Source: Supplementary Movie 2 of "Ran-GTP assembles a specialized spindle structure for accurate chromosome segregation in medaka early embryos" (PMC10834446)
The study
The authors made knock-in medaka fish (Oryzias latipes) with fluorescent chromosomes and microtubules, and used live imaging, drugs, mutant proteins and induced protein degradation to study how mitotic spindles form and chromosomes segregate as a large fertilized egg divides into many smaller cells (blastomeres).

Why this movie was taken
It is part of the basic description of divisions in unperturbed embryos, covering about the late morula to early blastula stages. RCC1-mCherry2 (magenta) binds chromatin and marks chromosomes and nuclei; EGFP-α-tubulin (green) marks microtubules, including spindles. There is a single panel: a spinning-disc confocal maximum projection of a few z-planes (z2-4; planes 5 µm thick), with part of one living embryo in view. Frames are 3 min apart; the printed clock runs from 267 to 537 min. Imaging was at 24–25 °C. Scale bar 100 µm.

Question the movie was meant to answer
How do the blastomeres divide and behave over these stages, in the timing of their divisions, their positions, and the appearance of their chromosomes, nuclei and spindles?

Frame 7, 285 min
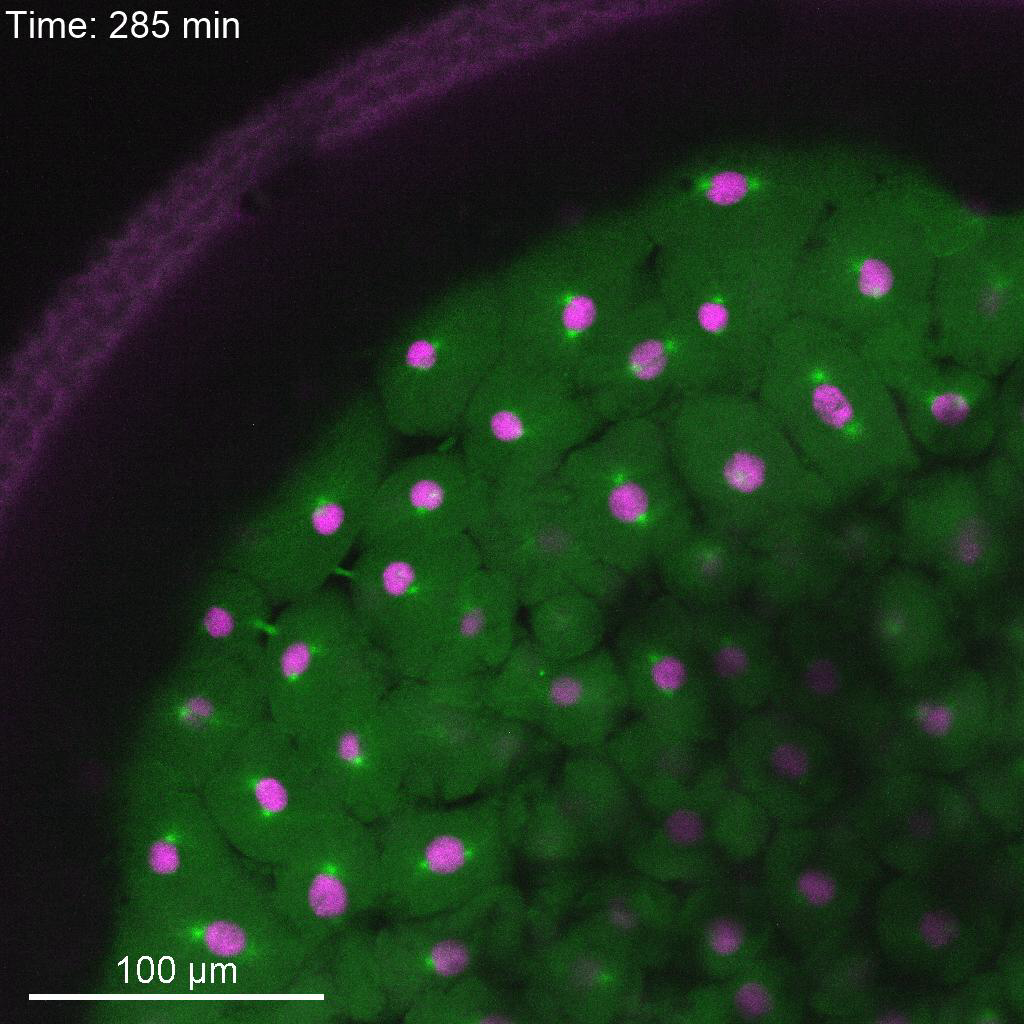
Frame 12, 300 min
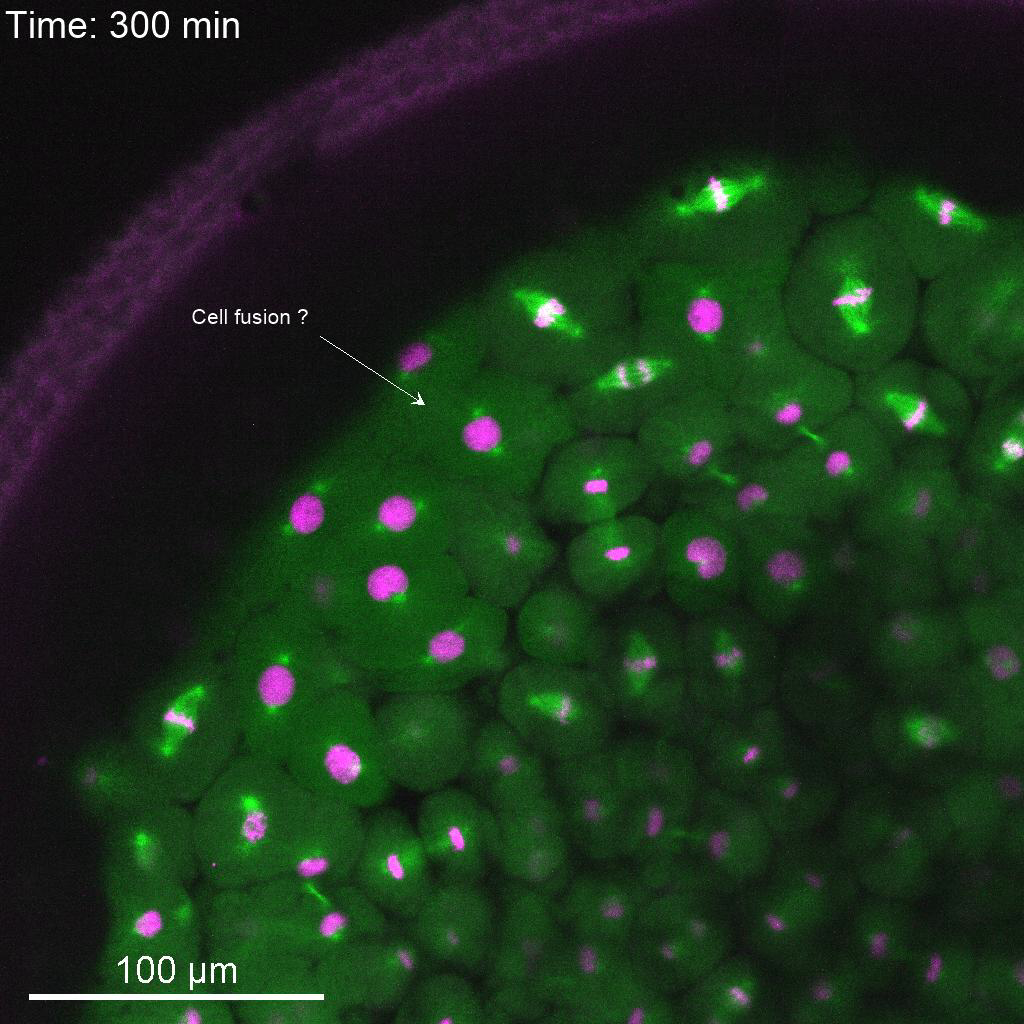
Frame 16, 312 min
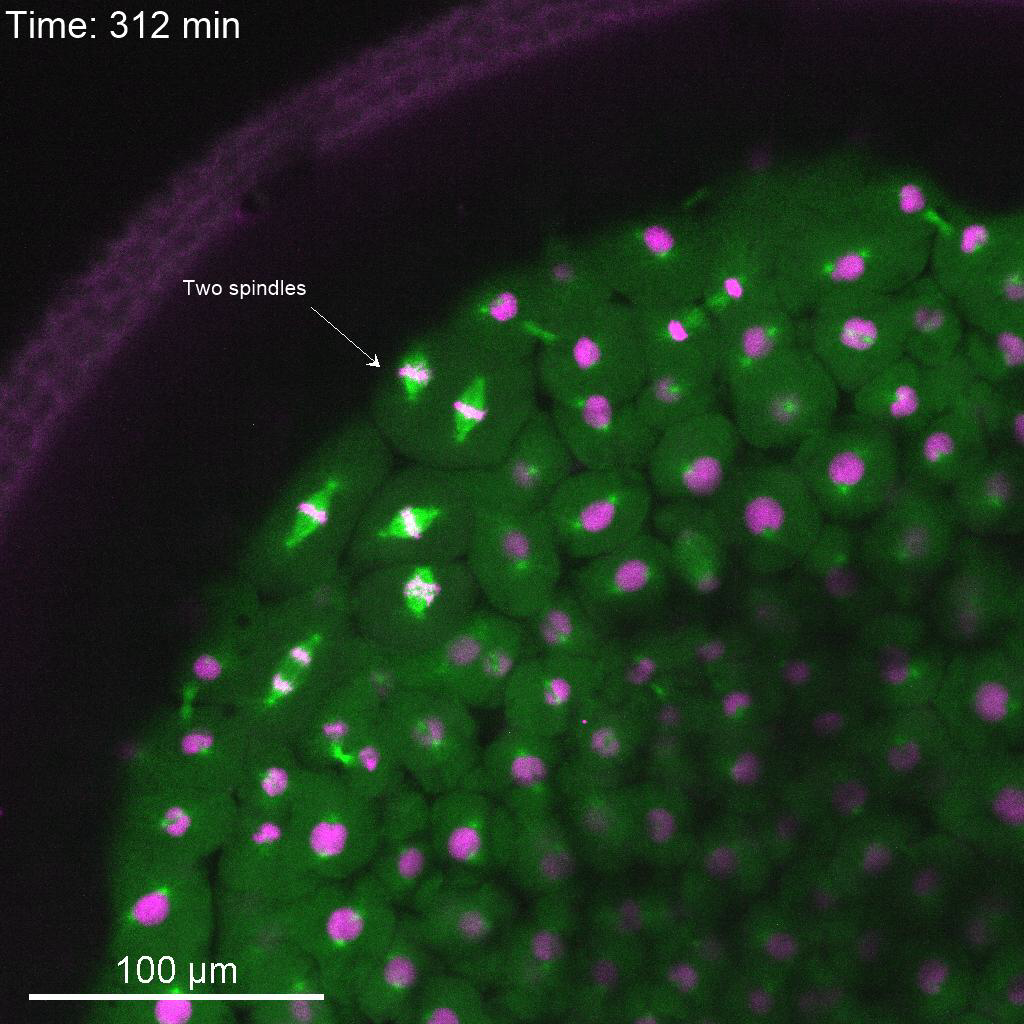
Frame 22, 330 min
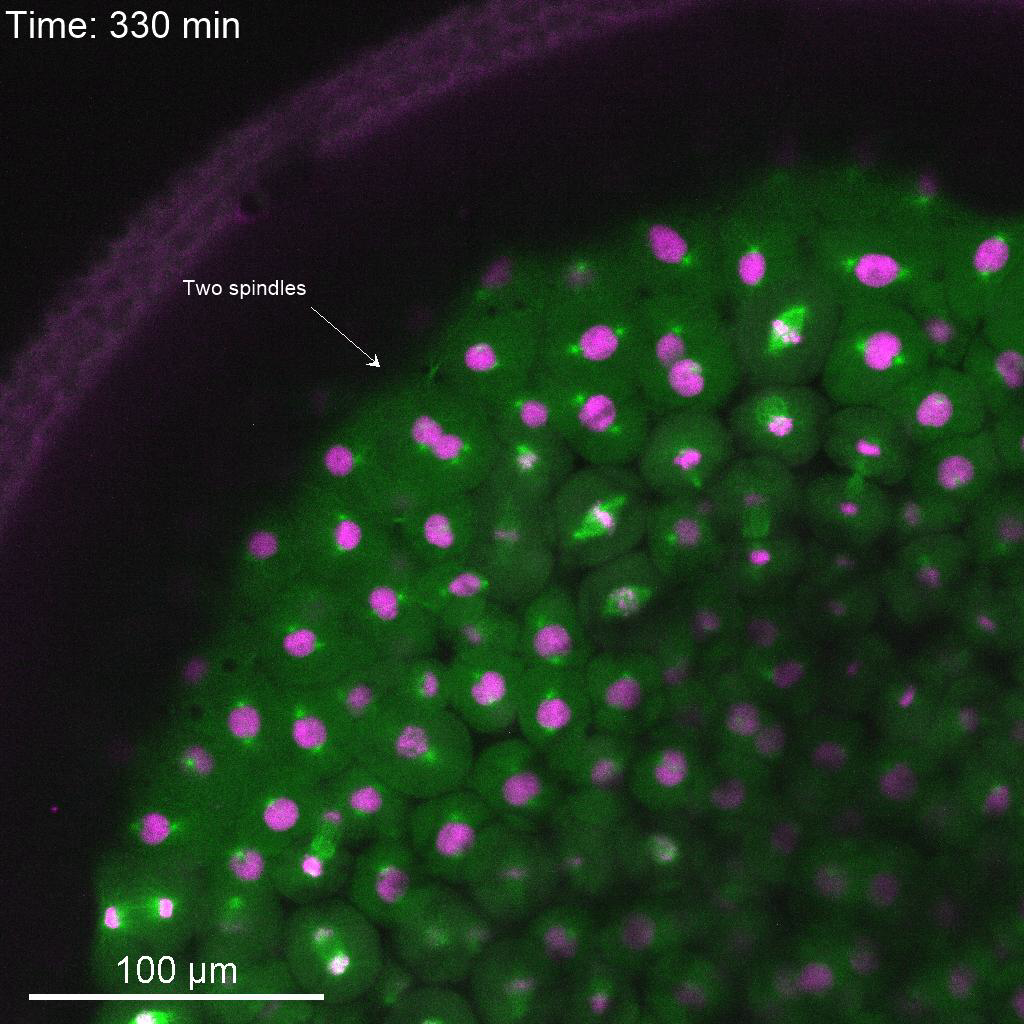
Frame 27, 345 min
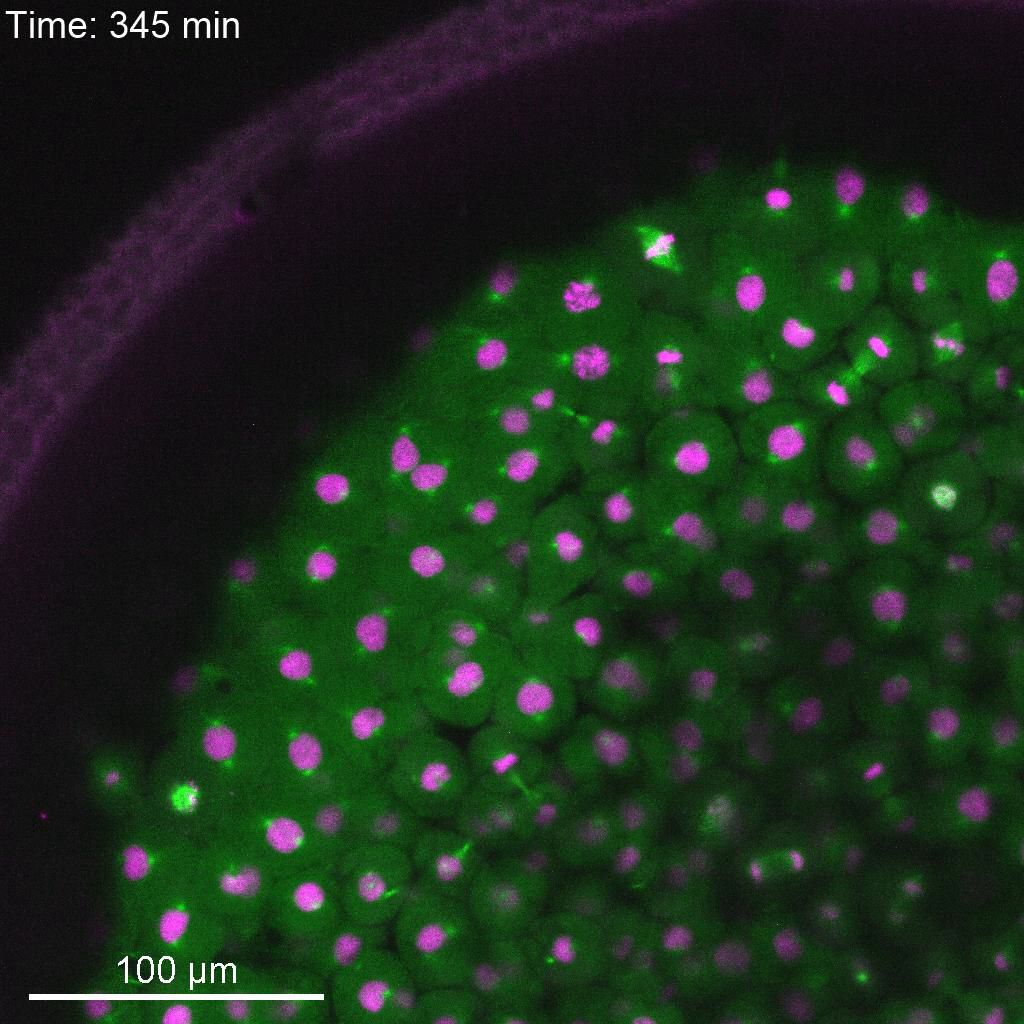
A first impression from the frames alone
Two non-sister edge blastomeres apparently merge without any perturbation. A gap and boundaries between edge cells fade around 285-300 min, and at 312 min one rounded outline holds two bipolar spindles. Backtracking in the notes gives the nuclei different mothers, each with its own outline, so failed cleavage of one mother does not explain the pair. A binucleate daughter follows. The authors mark fusion with a question mark, and the non-sister origin adds evidence for it. Alternatives remain: a persistent opening from an older incomplete division linking cousins, or overlap of two cells in the projection. Midbody-like bridges lie nearby, so reopening of an incompletely sealed bridge network is possible.

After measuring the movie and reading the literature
Two fish embryo cells appear to fuse
In one untreated medaka embryo, two neighbouring edge cells born from different mother cells (1 pair, 1 movie) come to share one cell outline with two spindles, and their paired nuclei later divide together abnormally; the authors already show this event and call it cell fusion.

What cannot be tested comes first: there is no membrane label, cytoplasmic tracer or full-depth stack, so fusion is judged from shape and mitotic behaviour in one pair of cells in one movie. Within that limit the first reader is right, and the conclusion is already the authors' own.

Two mother cells at the upper-left rim divide side by side in frames 2-4, with separate outlines and two daughters each. The inner daughter of the rim mother (A) and the upper daughter of its neighbour (B) then lie together with a clear border at frames 5-7 (tubulin dip 18-12%), which fades to 3-5% by frames 11-14.

The fading is weak evidence: an unfused neighbouring pair loses its border just as fully in interphase and regains it (11-15%) on rounding up. The useful frames are 15-17, when A and B stand in one outline, each with a bipolar spindle. A dip score still gave 7-8% between them, which spoke against sharing. I therefore compared that trough with the cell's own cytoplasm: 69.6 vs 67.5, 64.5 vs 64.2 and 70.3 vs 69.7, while neighbours' borders in frames 15-16 read 50-57. No border is detected in three of three frames.

The aftermath is stronger. Each spindle sends one daughter outward, and one daughter of each remains in a shared outline. The two nuclei press together for about 90 min, enter mitosis together and form one star-shaped array (frames 53-54), which splits into one large and two smaller masses. Overlapping but separate cells would not do this. Tracking excludes failed cleavage of one mother.

The route is untested. The movie starts too late to know whether the mothers were sisters joined by an old opening. I put shared cytoplasm at about 85% and de novo membrane fusion at about 65%. No frequency can be given: one other possible binucleate cell has an out-of-focus origin. All four other movies were viewed and none covers the stage unperturbed.

The paper reports the event. Its text attributes large nuclei to "previously uncharacterized cell fusion" and cites this movie. Supplementary Fig. 2d shows the same cells from two dividing mothers to the abnormal division, with the legend "two separated daughter cells (asterisks) were fused". The authors also answer a phototoxicity question. Elsewhere, enveloping-layer fusion is mentioned in killifish and margin-cell collapse in zebrafish.

Left as new are the explicit non-sister wording and two small controls. Real, but published.

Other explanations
1. Failed cleavage of one mother (A and B sisters): contradicted by tracking in frames 2-6; under 3%.
2. Two cells overlapping in projection: could explain frame 16 alone, but not one shared multipolar array at frames 53-57; about 7%. Overlaps do occur elsewhere, as nuclei that touch and then separate at frames 45-49.
3. Persistent opening between cousins from before the movie: the mothers' relation before frame 1 is unknown. The gap between mothers (frames 2-3) and the A-B line (frames 5-7) argue against a wide opening in these planes, not below them; about 20%, and it would still be shared cytoplasm.
4. Separate at frame 16, merged only at the next cytokinesis: no border detected between the spindles in frames 15-17; about 5%.
5. Phototoxicity: not tested for fusion itself. The authors report 82% (18/22) hatching with imaging and 85% (28/33) without, and large nuclei in non-irradiated embryos.

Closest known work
Nearest: PMC10834446 (source; opened): same event, same cells, same interpretation. Left as new: only the explicit non-sister wording and two small controls (fading in an unfused pair; tubulin level between the spindles).
PMC5465322 (opened, passages): annual killifish; two enveloping-layer cells undergo fusion in epiboly (Supplementary Movie 8 legend), and failed cytokinesis (Movie 7). Same: spontaneous cell fusion in a teleost embryo. Differs: later stage, epithelial layer, species.
PMC2873407 (opened, passages): zebrafish margin cells collapse to form the yolk syncytial layer near the mid-blastula transition. Differs: merging with yolk, not cell with cell.
PMC3131289 (opened, keyword search): medaka cleavage asynchrony; no passage found on fusion or binucleate cells.
PMC3515590 (abstract only): laser-induced fusion of mouse blastomeres.

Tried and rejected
Border fading as proof of fusion: rejected. First line-profile dips were confounded by spindle flanks; the narrow-dip version still gave 7-8% between the spindles, resolved by comparing with the cell's own cytoplasm (patches hand-placed). Search for more events by nuclear area returned mostly touching or overlapping nuclei and an image-edge cluster, so it gives no frequency. One abutting pair at the upper rim (about frames 55-77) may be another binucleate cell; its origin is out of focus, so it is not counted. Midbody as the seed of the opening: unsupported; A's own midbody points away from B (frames 5-6).

